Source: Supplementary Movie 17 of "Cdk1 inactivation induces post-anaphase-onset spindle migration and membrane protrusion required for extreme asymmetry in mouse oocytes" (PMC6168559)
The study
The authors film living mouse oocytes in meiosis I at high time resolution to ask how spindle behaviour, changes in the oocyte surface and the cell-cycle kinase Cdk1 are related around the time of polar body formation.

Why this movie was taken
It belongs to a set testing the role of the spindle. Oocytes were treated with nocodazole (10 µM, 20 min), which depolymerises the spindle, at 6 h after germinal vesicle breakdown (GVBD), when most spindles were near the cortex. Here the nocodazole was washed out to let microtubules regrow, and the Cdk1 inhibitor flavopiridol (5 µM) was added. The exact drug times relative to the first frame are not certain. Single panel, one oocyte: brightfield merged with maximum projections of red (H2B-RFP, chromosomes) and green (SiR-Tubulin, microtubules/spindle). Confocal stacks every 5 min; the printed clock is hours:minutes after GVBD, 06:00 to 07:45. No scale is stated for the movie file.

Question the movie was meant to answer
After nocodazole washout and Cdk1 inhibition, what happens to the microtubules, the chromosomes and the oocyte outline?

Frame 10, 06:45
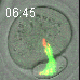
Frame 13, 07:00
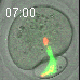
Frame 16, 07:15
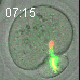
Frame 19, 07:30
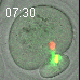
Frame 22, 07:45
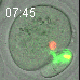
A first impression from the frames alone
Late one-sided microtubule bloom in the polar body while the oocyte's chromosomes stay bare. Seen: SiR-Tubulin stops falling near 07:25-07:30, then expands into a dense array on one side of the polar body. The other polar-body lobe and the oocyte's chromosome mass gain almost none, although a microtubule bridge still crosses the neck. Established: low Cdk1 activity generally favours longer, more stable microtubules, and chromatin can promote polymerisation through Ran-GTP. Inference: a global drug effect does not by itself explain two opposite microtubule states in still-linked compartments. The polar body may be biochemically different (tubulin regulators, organising centres, chromatin-to-volume ratio), or inherited midzone bundles may seed local growth.

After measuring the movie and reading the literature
Polar body keeps microtubules; oocyte chromosomes lose theirs
In 3 of 4 filmed mouse oocytes treated with a Cdk1 inhibitor, the polar body held a dense microtubule array while the egg's own chromosomes had few microtubules; the late 'bloom' was measured in one oocyte only and may be an old array swinging back into view.

What cannot be tested comes first: the files are flat projections, so tilt, true polymer mass and exchange across the neck are out of reach, and the late rise was measured in one oocyte.

In that oocyte the contrast is visible. From 07:25 to 07:45 polar-body green roughly doubles, 8,582 to 19,101 units; the oocyte side, bridge included, gains 22%, or 52% from its own minimum at 07:30. The far side of the oocyte's chromosomes stays near ooplasm level. Yet at 06:45 the polar-body array already had nearly its 07:45 size and brightness (20.8 x 12.3 px, 17,507 units, against 22.5 x 12.2 px, 19,101). Between, it sweeps from the lower to the right lobe, its projected length shrinking to 12.8 px and recovering. An array passing through the optical axis would do this; so would shrinkage and regrowth. Against pure rotation, the chromosome rod never re-lengthens (17.9 to 7.0 px) and green around those chromosomes does not dip. I leave the two about even. Movie 15 gave no such dip and rise.

The end state is sounder: 3 of 4 flavopiridol oocytes. Movie 15 (no nocodazole) shows an array filling most of the polar body, a thin bridge and only residual green at the inner chromosomes. Movie 10, treated at 4 h, ends the same way. Movie 9 does not, though its label is dim and it stops at 06:55; Fig. 2g also has an inner array. One untreated oocyte (Movie 1) has a dense polar-body array too, beside an oocyte spindle. Flavopiridol thus seems chiefly to change the oocyte side.

That side has a published explanation: the same dose at meiosis I exit gives an interphase-like oocyte with a nucleus, diffuse microtubule network and persisting central spindle (PMC4418673). Here the diffuse ooplasm signal rises from about 3 to 15 levels above outside background, and the source figure shows a pale round nucleus and speckled ooplasm at 12:00. Dye uptake may contribute. That the polar body simply keeps its inherited half-spindle is my inference.

The source paper pictures the pattern in Figs 3d and 3f without remark in the passages read. Two cell-cycle states across one neck is supported only by the polar-body chromosomes staying compact while the inner mass rounds up, in this oocyte. It needs EB3 comets, 3D polymer and a neck-exchange test. I rate it a modest new case of a known drug effect.

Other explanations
1. True local regrowth in the polar body (first reader). For: the array broadens and clipped pixels double, f18-22; minor axis 8.9 to 12.2 px, f20-22; the chromosome rod does not re-lengthen. Against: end size equals f10; projection and clipping; not repeated in Movie 15. 40% as main cause of the rise. 
2. Polar-body cytoplasm biochemically different (regulators, MTOCs, slower Cdk1 loss). For: polar-body chromosomes stay compact while the inner mass rounds up, this oocyte. Against: the untreated polar body also holds a dense array, so inheritance and small volume may suffice. 15-20%, untested. 
3. Nocodazole-washout effect. Against: Movies 15 and 10 (2 of 2 with the end state outside this movie) had no nocodazole. 5% for the end state; not excluded for the dip and rise, measured only here. 
4. SiR-Tubulin uptake. For: ooplasm signal climbs steadily. Against: uptake should not give a local dip then rise. 10%, may explain the diffuse rise. 
5. Inner microtubules outside the stack. Against: the inner chromosomes are in the stack and the same is seen in two other oocytes; stack limits were not checked. 5%.

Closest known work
Nearest: PMC4418673 (opened): 5 uM flavopiridol at 9 h post-GVBD gives decondensed chromatin in a nucleus (n = 38), a diffuse microtubule network in the oocyte, and a central spindle persisting to the polar body in 33 of 38. Same: drug, dose, oocyte state, bridge. Differs: fixed at 20 h; the passages read do not describe polar-body polymer; at 6 h it reported no polar bodies (n = 25). Left as new: the live polar-body array next to such an oocyte, already pictured but undescribed in the source. 
PMC10654508 (opened): in untreated telophase I, midzone microtubules differ between egg and polar-body sides, with more EB3 on the egg side. Same: asymmetry across the neck. Differs: opposite sense for EB3, no drug, earlier stage. 
PMC6168559 (opened): source paper, pictures it without comment in the passages read. 
PMC7341875 (title and abstract only): spindle size and speed after anaphase.

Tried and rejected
Bleaching or rescaling: outside background constant. Nocodazole as the cause of the end state: Movies 15 and 10 lack it. End state peculiar to this movie: rejected by the same two. Late dip and rise as a general feature: not supported by Movie 15. Comparing absolute green between movies: display scaling differs, so not used. Inner-chromosome ring in a check returned nan through a coding error; redone in a check. Searches found no paper on polar-body microtubules after Cdk1 inhibition; they cover open titles and abstracts only.

